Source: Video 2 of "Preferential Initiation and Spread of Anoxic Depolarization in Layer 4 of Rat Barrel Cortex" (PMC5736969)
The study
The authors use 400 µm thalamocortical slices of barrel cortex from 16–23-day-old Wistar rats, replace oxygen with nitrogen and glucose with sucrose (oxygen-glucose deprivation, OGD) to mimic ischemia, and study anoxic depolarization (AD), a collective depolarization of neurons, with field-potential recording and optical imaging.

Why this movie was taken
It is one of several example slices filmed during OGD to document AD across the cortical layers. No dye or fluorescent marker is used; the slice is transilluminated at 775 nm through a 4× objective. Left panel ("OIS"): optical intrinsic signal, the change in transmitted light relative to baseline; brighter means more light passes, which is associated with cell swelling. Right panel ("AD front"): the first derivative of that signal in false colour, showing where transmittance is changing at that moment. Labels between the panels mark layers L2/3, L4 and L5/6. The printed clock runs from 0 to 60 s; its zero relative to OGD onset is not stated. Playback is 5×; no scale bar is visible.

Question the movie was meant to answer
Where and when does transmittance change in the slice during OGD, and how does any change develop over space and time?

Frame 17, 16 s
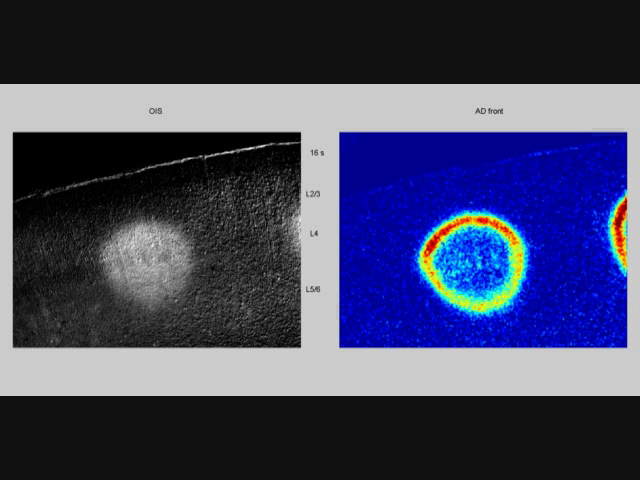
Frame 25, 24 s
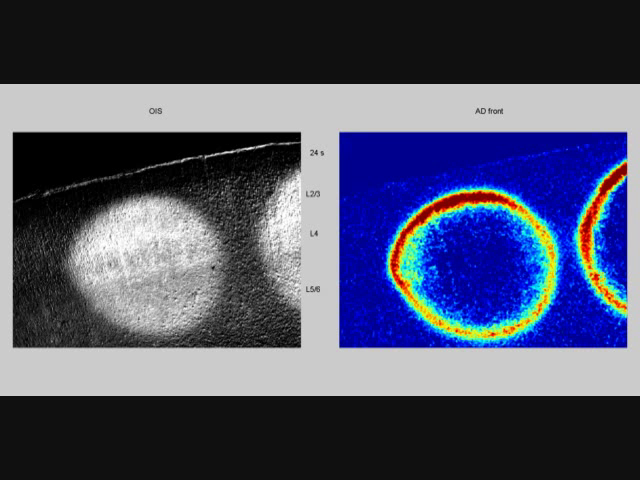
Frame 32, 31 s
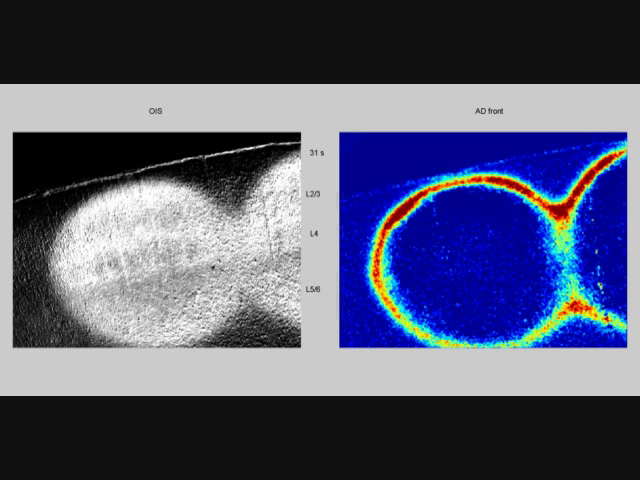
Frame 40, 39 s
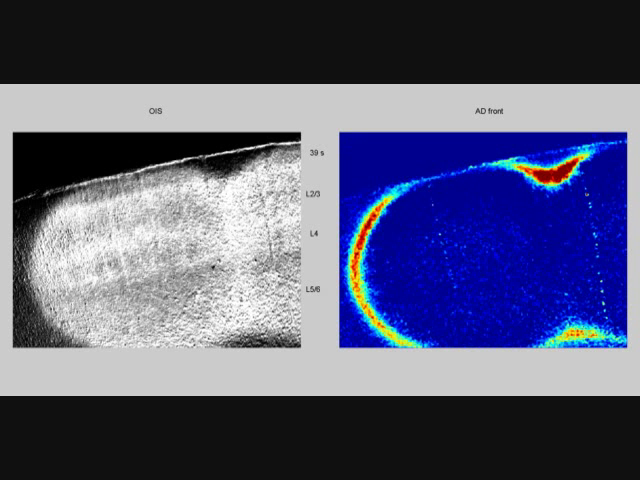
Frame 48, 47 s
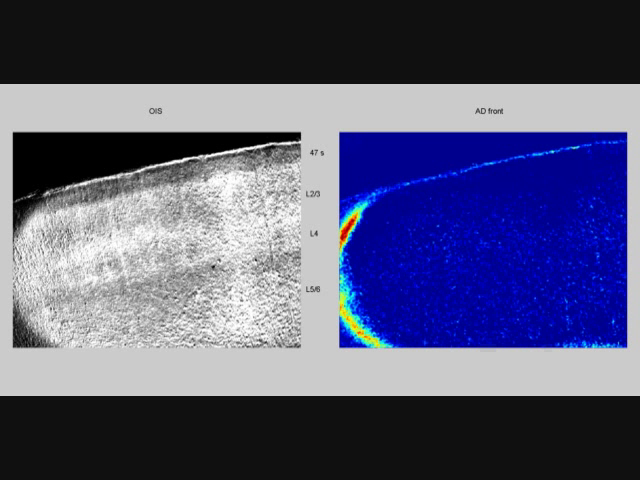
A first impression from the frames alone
Anoxic swelling draws a barrel map without any stain: dimmer patches separated by brighter strips. Seen: once the front has passed, L4 splits into a row of dimmer patches with brighter radial strips between them. The pattern lasts to the end and was not obvious at baseline. Inference: barrel cores and septa gain different amounts of water or change scattering differently. Possible causes are thalamocortical axon density, cell packing, extracellular space or astrocyte coverage. The background mentions layers but no sub-layer pattern, so the wave may expose columnar differences in ischemic response.

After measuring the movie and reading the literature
Ischemic clearing shows barrels as a negative image
In three of six brain-slice movies examined, layer 4 cleared unevenly after oxygen and glucose were withdrawn, leaving dim patches and bright strips that look like a negative of the barrels already faintly visible before the insult.

Two tests that would settle this could not be run: there is no stain of these slices, and the raw light values are not published. What follows is a pattern that is seen, and a cause that is inferred.

After the wave of anoxic depolarization crosses the slice, layer 4 stays uneven: dimmer patches with brighter radial strips, fixed from about frame 31 (frame-to-final correlation 0.95, then at least 0.98). Drift, repeated frames and saturation do not explain it in this movie. It is clear in 3 of the 6 movies examined (main, Videos 1 and 3) and weak or unresolved in the other three (Videos 4, 5 and 7).

The wave does not expose a hidden map. The authors chose slices with visible barrels, and the resting infrared pictures of these three slices show light patches with darker gaps in layer 4, faintly in the main slice. The movie resembles the negative of that picture. At the clearest landmarks, dark gaps end 29, 35 and 44 grey levels above light patches (3 of 3 slices), against +5, +1 and -8 in layer 5. The landmarks were few, chosen by eye and not read blind.

Several measurements go against a neat story. Lateral variation is no larger in layer 4 than in layer 2/3 of the main movie (9.4 vs 10.4). In Video 1, layer 2/3 shows the same sign at the same positions (+14.6), so radial streaks or vessels may contribute there; in the other two slices layer 2/3 has the opposite sign. Video 3's plateau is less stable (r=0.62) and Video 1 is 14% near-saturated.

A negative is what the arithmetic would give. The signal is change divided by resting light, per pixel. Darker tissue has a smaller divisor and more scatter to lose. If layer 4 cleared to one final transparency, a resting contrast of 3-5% would give the observed 14-23%; if all pixels gained equal light, 14-23% would be needed. The first seems plausible for such faint barrels, but resting contrast was not measured. A true core-septum difference remains possible, and transmittance does not measure water. The first reader's proposed normalisation is already in the published signal; the useful test is to undo it.

The paper compares layers, not cores with septa, in the text and figures examined (Figs 2, 3, 6); Figs 1, 4 and 5 were not viewed. Passages from two later papers of the laboratory do not report it. What remains new is an unremarked inverse relation in three slices: a methods caution more than a biological claim.

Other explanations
1) Barrel cores lose less scatter or swell less than septa in absolute terms. For: uniform gain needs 14-23% resting contrast, which looks more than the faint DIC shows (DIC contrast not measured). Against: equal final clarity needs only 3-5%, and polarity is inverse to the resting image. Not tested; about 20%. Note that clearing to one final level also means gaps gain more light in absolute terms, without needing more water. 2) Vessels or radial streaks rather than septa. For: some strips extend past L4, and Video 1 L2/3 shows the same-sign contrast. Against: main and Video 3 L2/3 have the opposite sign, and L4 vs other depths is nearly uncorrelated in the main movie. About 10%. 3) Faster onset of later darkening in cores. Against: pattern and L4 level (194 to 193) are flat from frame 36. About 3%. 4) Saturation, drift, compression: excluded as main cause in the main movie; Video 1 is 14% and Video 3 6% near-saturated, and Video 3's barrel-scale plateau r is only 0.62 (the front had perhaps not cleared the crop). About 2%.

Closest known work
Nearest opened: PMC5736969 itself - same movie, barrels visible at rest, OIS by layer; what is left is only the unremarked inverse relation between resting patches and plateau signal in 3 of 6 movies. PMC6305551 (opened by keyword): same lab and preparation, transparency rise and tissue movement after AD, OIS from one barrel region; no core-septum comparison in the passages returned. PMC7643106 (opened by keyword): same (I-I0)/I0 method; none in the passages returned. PMC5733043 (abstract only): more light transmitted through an active barrel after sensory stimulation in vivo; different stimulus. PMC3430631 (abstract only): spectral intrinsic signals in hypoxic spreading depression; not barrel. That living barrels look like light hollows with dark septa is from memory; searches 31, 37 and 39 gave no paper that I opened for it.

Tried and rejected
A check used a misplaced L4 line (offset subtracted twice in the main movie, too shallow in Video 1); its profiles are discarded for a check. Lateral variance as a test of L4 specificity came out against it (L2/3 varies more in the main movie). Video 1 L2/3 came out with the same sign as L4. Baseline OIS vs plateau correlation (0.28, 0.55, 0.65 in main, Video 1, Video 3) is same-sign but confounded by the initiation patch and texture. Figure files are not readable from the script, so pixel registration to the DIC image was impossible.

